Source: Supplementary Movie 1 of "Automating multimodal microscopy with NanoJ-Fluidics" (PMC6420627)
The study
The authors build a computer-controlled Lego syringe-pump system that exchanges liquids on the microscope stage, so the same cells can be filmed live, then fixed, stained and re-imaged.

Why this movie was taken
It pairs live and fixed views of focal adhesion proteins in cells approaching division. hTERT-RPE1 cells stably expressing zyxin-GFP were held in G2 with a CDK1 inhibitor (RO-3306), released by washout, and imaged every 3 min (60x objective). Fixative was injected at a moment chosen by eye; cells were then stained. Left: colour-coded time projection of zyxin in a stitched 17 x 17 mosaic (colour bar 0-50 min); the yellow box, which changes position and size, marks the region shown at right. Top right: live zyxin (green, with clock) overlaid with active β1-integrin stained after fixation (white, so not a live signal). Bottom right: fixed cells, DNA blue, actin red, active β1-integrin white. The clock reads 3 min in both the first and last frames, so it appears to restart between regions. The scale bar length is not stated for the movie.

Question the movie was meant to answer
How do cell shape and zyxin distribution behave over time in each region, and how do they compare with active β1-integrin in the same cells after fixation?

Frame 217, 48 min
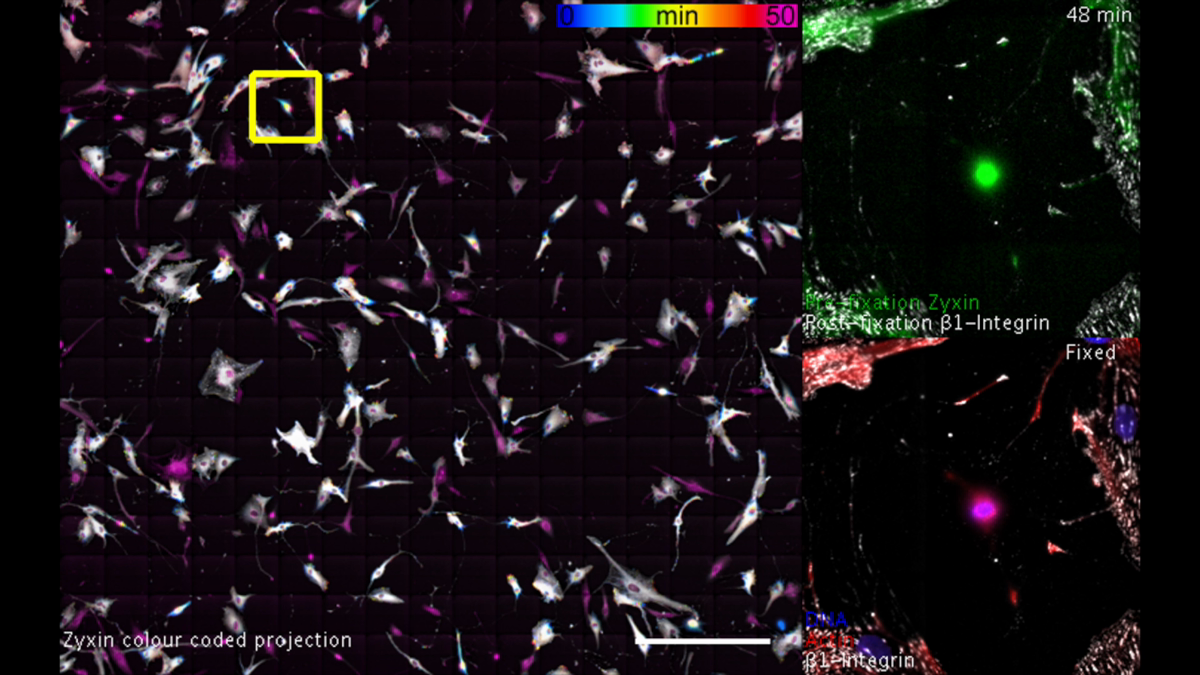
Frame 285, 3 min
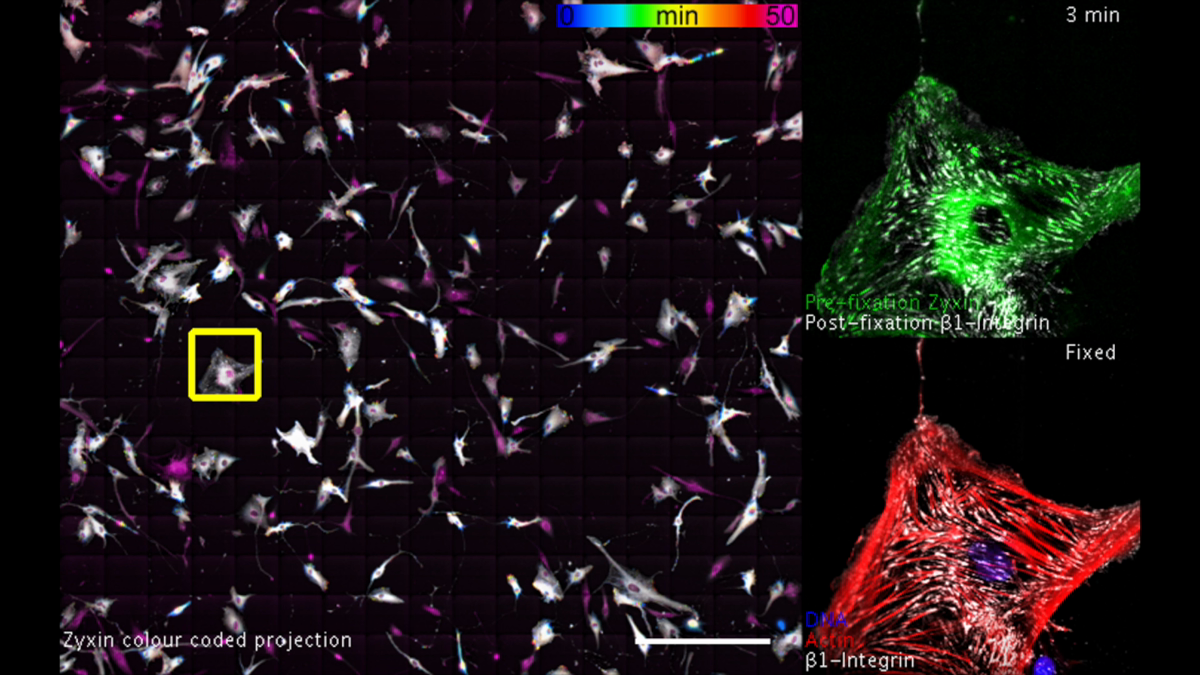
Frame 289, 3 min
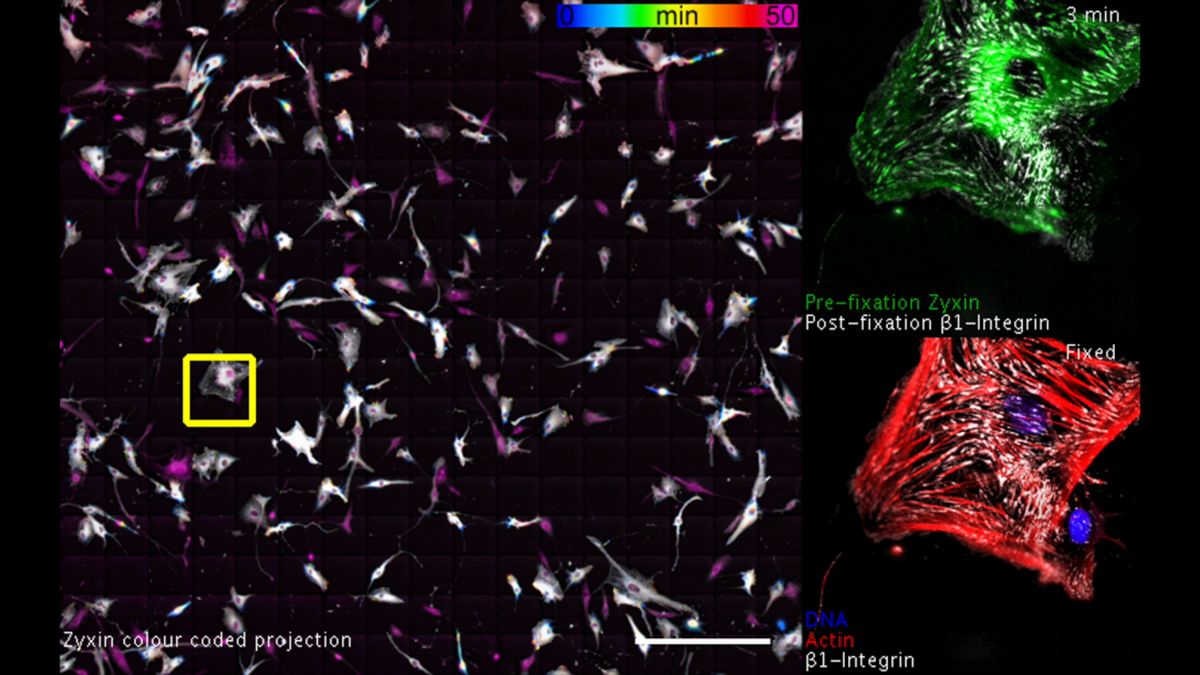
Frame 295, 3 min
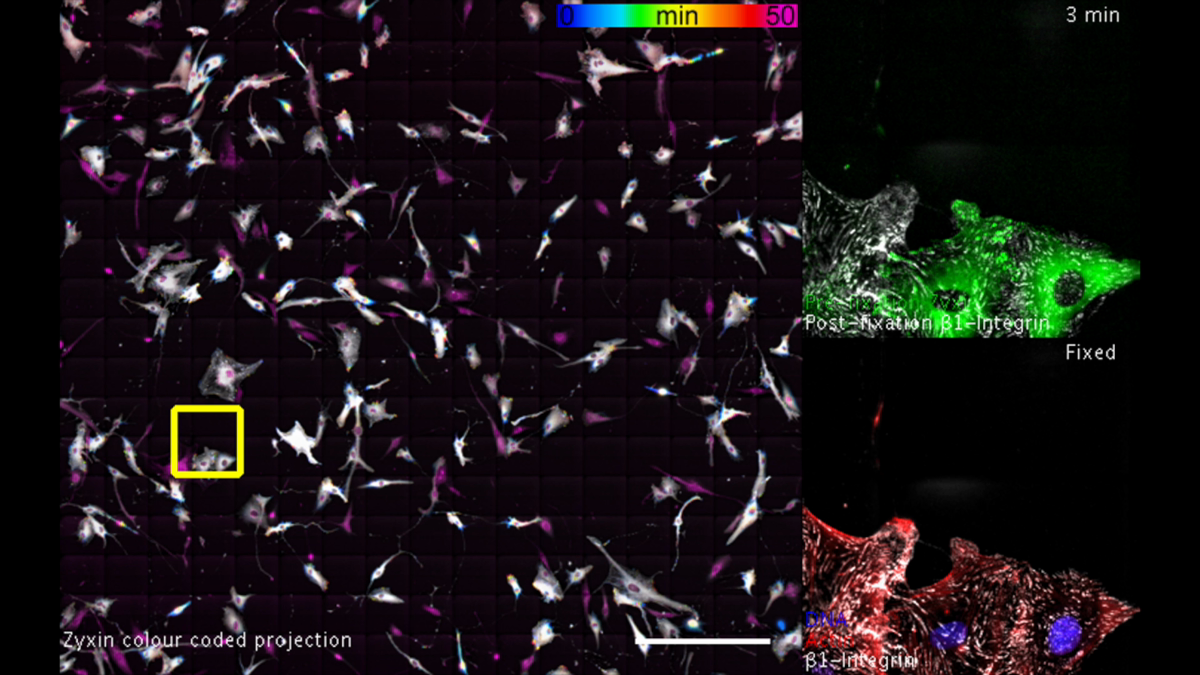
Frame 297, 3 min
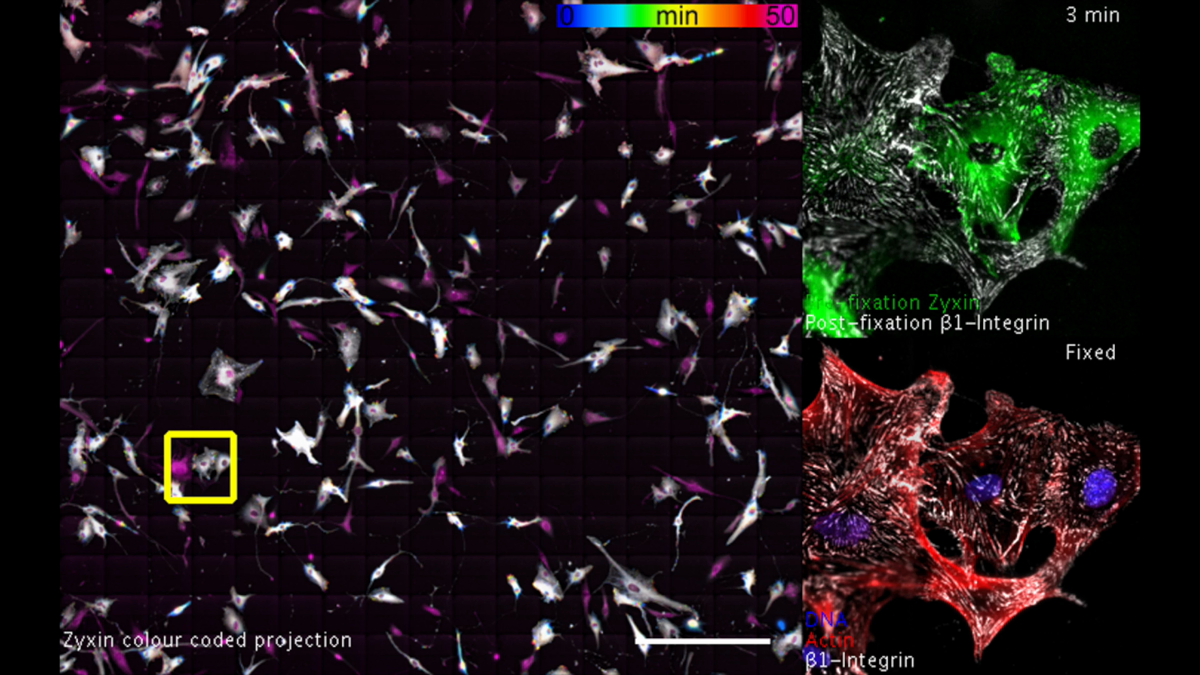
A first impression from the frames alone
Zyxin and actin remain in a tail remnant with little active β1, the reverse of the integrin-outlasts-zyxin pattern. Seen: after the body has become a sphere, a short zyxin streak (42 min) and then a spot (48 min) remain on the line of the former tail. A small actin-positive body lies near the same place after fixation, with little active β1 over it. At the withdrawn ends of the other rounding cells, β1 stays and zyxin goes. Inference: the cell may leave two kinds of remnant, a membrane trail holding integrin and a pinched-off cytoplasmic pocket carrying zyxin and actin. If so, zyxin loss at rounding is not uniform within one cell. A diffuse zyxin pool in the pocket is likelier than a loaded adhesion.

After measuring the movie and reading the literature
Rounding cells can leave an actin bead behind
In two of four rounding cells, part of the long tail was left as a small blob holding actin and the adhesion protein zyxin; one blob also carried a clear integrin spot and the other only a faint haze, so a reversal of the usual 'integrin outlasts zyxin' pattern is not established.

The tests that would establish the mechanism, a cytosolic marker, a membrane label and photobleaching, cannot be run on this movie. What follows is what is seen.

As the named cell rounds for mitosis, its lower tail straightens, thins beside the body and shortens from its tip. By 36-42 min a zyxin streak lies apart from the sphere; by 48 min it is a compact spot, 86 grey levels over background noise of about 2.6. After fixation a 98-pixel actin body lies within about two pixels of it. A similar body forms in a second cell, so the count is 2 of 4 rounded cells. The spot is real.

The claim that it has little active β1, reversing the usual pattern, fails in the named cell. In the live panel, which carries no actin overlay, the bead's β1 punctum reads 32.6, above all nine more distal peaks on that tail (6.8-24.7). Beyond the bead, zyxin is gone while β1 puncta mark the vacated tail. The familiar order therefore holds along the same tail.

The second cell goes the other way. Its actin body has only a faint β1 haze, maximum 10. So β1 content varies, with one example of each, and a class of remnant poor in β1 is not excluded. The same check showed that the fixed panel overstates β1 beneath bright actin.

The best explanation, about 60%, is tail cytoplasm or a contracting actin remnant trapped as the tail thins. This is inference. Display gain changes between frames, reference cells disagree and the sphere is saturated, so neither enrichment nor conservation of zyxin can be tested. Severing is not shown in the named cell, where faint actin and β1 continue along the line; the second cell shows a gap in zyxin by 18-21 min, but no membrane label. A retained adhesion is less likely, because the bead moves and because zyxin is reported absent from mitotic retraction-fibre adhesions (PMC9106588).

The paper reports zyxin retraction and β1 persistence; its Fig. 2 shows another cell with no visible bead. Severed mitotic retraction fibres (PMC7614879) and bulges on retraction fibres (PMC11900186) are known. What remains new is small: a zyxin- and actin-bearing tail body in two cells of one movie. Other movies lack the markers. Filming through division with a cytosolic protein and a membrane label would show whether the bead is cut off, recovered or lost.

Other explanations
1. Two kinds of remnant, an integrin trail and a zyxin/actin pocket poor in β1 (about 15%). For: the second body has only haze (max 10); in the named cell actin excess is 0 over the trail. Against: the named bead holds the brightest distal β1 punctum.
2. Retained zyxin-loaded adhesion or contracting actin bundle as the main cause (about 15%). For: strong actin; a β1 punctum at the bead's lower edge in 1 of 2. Against: the bead moves and shortens and lies 8-10 px off the original tail; PMC9106588 finds zyxin absent from retraction-fibre adhesions.
3. Display, compression or overlap artefact (about 5%). For: varying gain, β1 drawn on every live frame, fixed-panel β1 inflated under actin. Against: continuous tracking from the tail, separate actin stain, second cell.
4. Fixation-induced change (about 5%). For: the largest shortening falls between 42 and 45 min, when frame appearance also changes. Against: the streak is already isolated at 36-42 min; the second cell's gap appears by 18-21 min.

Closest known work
Nearest opened: PMC9106588 (passages read): at mitotic entry in HeLa, zyxin is absent from retraction-fibre adhesions that keep active β1, kindlin and talin. Same: zyxin lost, active β1 kept. Left as new: a discrete zyxin/actin bead on the former tail in 2 of 4 cells.
PMC7614879 (passages read): severed retraction fibres at mitotic rounding, increased by Ras. Same: fibres can be cut. Differs: no zyxin-bearing body in those passages.
PMC7423972 (passages read): review; adhesions disassemble, β1-containing retraction fibres remain. It cites Dix et al. 2018, which I could not find in the archive or read.
PMC11900186 (passages read): tension-driven bulges and pearling on retraction fibres. Same: contents gather on a thinning tube. Differs: not mitosis, membrane nanotubes.
PMC5674152 (abstract only): migrasomes hold cytosolic components and pair with integrins; migrating cells.

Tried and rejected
Absolute zyxin over time and conservation: rejected, gain varies and references disagree. Bead-to-sphere zyxin ratio: rejected, sphere saturated. Fixed-panel β1 under bright actin: rejected as a measure after it read 2-5 times the live-panel value. Bodies beside cell 3: present from 3 min, not counted; cell 2's tail keeps an actin-positive connection, not counted. The cell at right of the last region had not finished rounding. Severing: inconclusive in the named cell; in the second cell the zyxin gap is clear by 21 min but the sphere's halo disturbs the first points. Searches for shed fragments at mitosis found no match.

